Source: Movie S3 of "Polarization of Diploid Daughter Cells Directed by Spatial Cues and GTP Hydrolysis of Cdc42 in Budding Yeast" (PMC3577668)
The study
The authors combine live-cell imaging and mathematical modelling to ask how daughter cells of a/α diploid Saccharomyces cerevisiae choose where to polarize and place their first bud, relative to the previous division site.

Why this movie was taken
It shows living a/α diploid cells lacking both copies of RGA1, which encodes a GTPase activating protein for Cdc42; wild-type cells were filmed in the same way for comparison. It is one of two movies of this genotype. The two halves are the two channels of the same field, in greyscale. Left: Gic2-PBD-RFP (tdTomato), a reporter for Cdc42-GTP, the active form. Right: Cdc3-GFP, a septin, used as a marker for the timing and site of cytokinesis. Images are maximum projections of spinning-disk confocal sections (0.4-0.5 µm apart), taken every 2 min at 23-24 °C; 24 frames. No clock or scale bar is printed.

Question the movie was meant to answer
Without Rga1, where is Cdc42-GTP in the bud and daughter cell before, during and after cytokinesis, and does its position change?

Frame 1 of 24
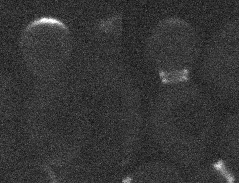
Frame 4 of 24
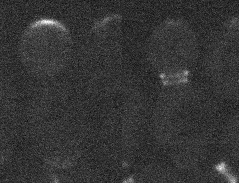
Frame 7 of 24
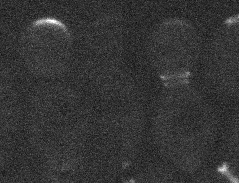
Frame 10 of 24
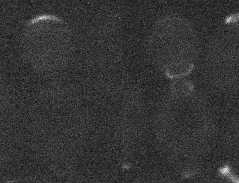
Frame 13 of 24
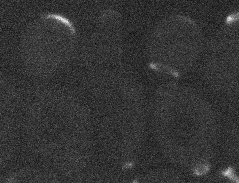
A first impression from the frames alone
Tip Cdc42-GTP is carried through septin loss and cell separation without clearing, in a cell without Rga1. Seen: the Gic2-PBD crescent is at the tip in every frame. It weakens to under half its earlier amount around frame 10, but is never absent, and the division site shows no lasting enrichment. Known from the comparison in my notes: a wild-type daughter filmed the same way loses the crescent for about four minutes around the split and then rebuilds it. Inference: Rga1 may act at the tip as well as the division site, so polarity here is inherited rather than re-established. The normal distal position would then hide an abnormal history.

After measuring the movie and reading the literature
Without Rga1, active Cdc42 stays at bud tip
In one filmed yeast daughter lacking Rga1, the patch of active Cdc42 stayed at the far tip in all 24 frames of a division, whereas the one normal daughter filmed lost it for two frames; the source paper already reports this for about 58% of 19 mutant daughters.

The mechanism the first reader proposed cannot be tested in these movies, and the observation itself is already published. What remains is a sound single-cell observation: the tip signal is present in 24 of 24 frames of one rga1 daughter.

A normal diploid daughter is expected to lose active Cdc42 from the bud tip, show some at the division site, and then rebuild it at the far pole. Here the brightest tip signal is 131-169 grey levels in frames 1-8, 88 at its lowest (frame 10) and 94-125 later; the same measure on the mother reads about 11. A rim profile agrees. The frame-10 dip is to 38% of total signal but only to 53-60% of peak, and it coincides with hinge opening and swivelling. It is not clearing. Early peaks are partly saturated.

The same measure detects real loss elsewhere. Wild type goes 196, 150, 54, 40, 166, and this happens 6-8 min before the septin hinge opens, rather than around the split. Persistence appears in 0 of 4 other movies, including the other rga1 movie.

Two results count against a strong reading. First, the tip empties without Rga1 in S2 and S4, and in 42% of the paper's 19 rga1 daughters, so Rga1 is not required for clearing; its loss only makes retention common. A contest between poles, helped at the distal pole by Bud8, fits better than direct action at the tip, but the paper notes that early tip Cdc42-GTP does not need Bud8, and neither route is proven. Second, S3 begins with doubled septin rings and I see no widening; in three other movies relocation preceded hinge opening by about 16-28 min, against 16 min filmed here. An earlier clearing is therefore not excluded, although the authors mark ring splitting at 2 min and wild type clears later. A faint neck signal at frame 5 might show the neck phase, but it is one post hoc frame and its strip mean is no brighter than bud cytoplasm.

The paper states the finding in its abstract, counts it in 57.9% of 19 rga1 and 0 of 15 wild-type movies, cites this movie, and discusses the caveat, Bud8 and apical growth. Fig. 4 shows this cell and the frequencies; Figs 5-7 give the double mutant, Bud8 counts and model. Beyond the source paper, the nearest opened result is tip retention in haspin mutants held in mitosis. Nothing essential is new.

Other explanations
1) The tip cleared before frame 1. For: S3 rings are already double at frame 1 and their gap is flat (6.1-6.5 px) through frame 6, so I do not see splitting happen; in S2, S4 and S5 the move came roughly 16-28 min before hinge opening, as long as or longer than the 16 min filmed in S3. Against: wild-type loss is 6-8 min before opening, and the authors mark ring splitting at 2 min in this cell, with relocation following their splitting mark by several minutes in S2, S4 and S5. About 20%.
2) A loss shorter than 2 min was missed. The paper gives a related caveat, missed transient proximal localization. Wild-type loss lasted two frames. About 10%.
3) Rga1 acts directly at the tip (reader's inference). Untested; the tip can clear without Rga1. About 15% as main cause.
4) Indirect route: longer apical growth delivers more Bud8 or polarisome to the tip. Proposed by the paper, correlative Bud8 data. About 40%, overlapping the best explanation.
5) Display, focus or ROI artefact. Under 3% for presence of the tip signal, because the same ROI-free measure finds loss in all four other movies. Amounts are affected by saturation and swivel.

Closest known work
PMC3577668 (source, opened): same cell, same result, same inference of an additional Rga1 role. Nothing essential is left as new.
PMC7308332 (opened by keyword): yeast lacking haspin keep Cdc42-GTP polarized at the bud tip during a nocodazole mitotic delay (76% vs 44%). Similar failure to disperse tip polarity; differs in gene, stage and drug.
PMC3582507 (opened by keyword): rga1 and gps1 cells accumulate Gic2-PBD at the neck after ring contraction; about the division site, not tip persistence.
PMC7328677 (opened by keyword): review; the passages found describe Rga1 as excluding the old division site and cite the source paper for it.
PMC3730058 (search result only, not opened): septins inhibit Cdc42 through GAPs at bud emergence.

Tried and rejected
Septin gap as a common clock: rejected, because pixel sizes differ and S1, S2 and S3 already begin with double rings.
Daughter-minus-mother cytoplasm step as a sign of compartment closure: about 2.7 levels between frames 2 and 3 in S3, no clear step in wild type, uneven background; not used.
Bleaching as cause of the frame-10 dip: rejected, because the tip recovers to 115-125; it may contribute to the slow decline.
Circular-ROI jitter: not informative on persistence as run, replaced by an ROI-free measure.
First polar-profile script failed and was rerun.

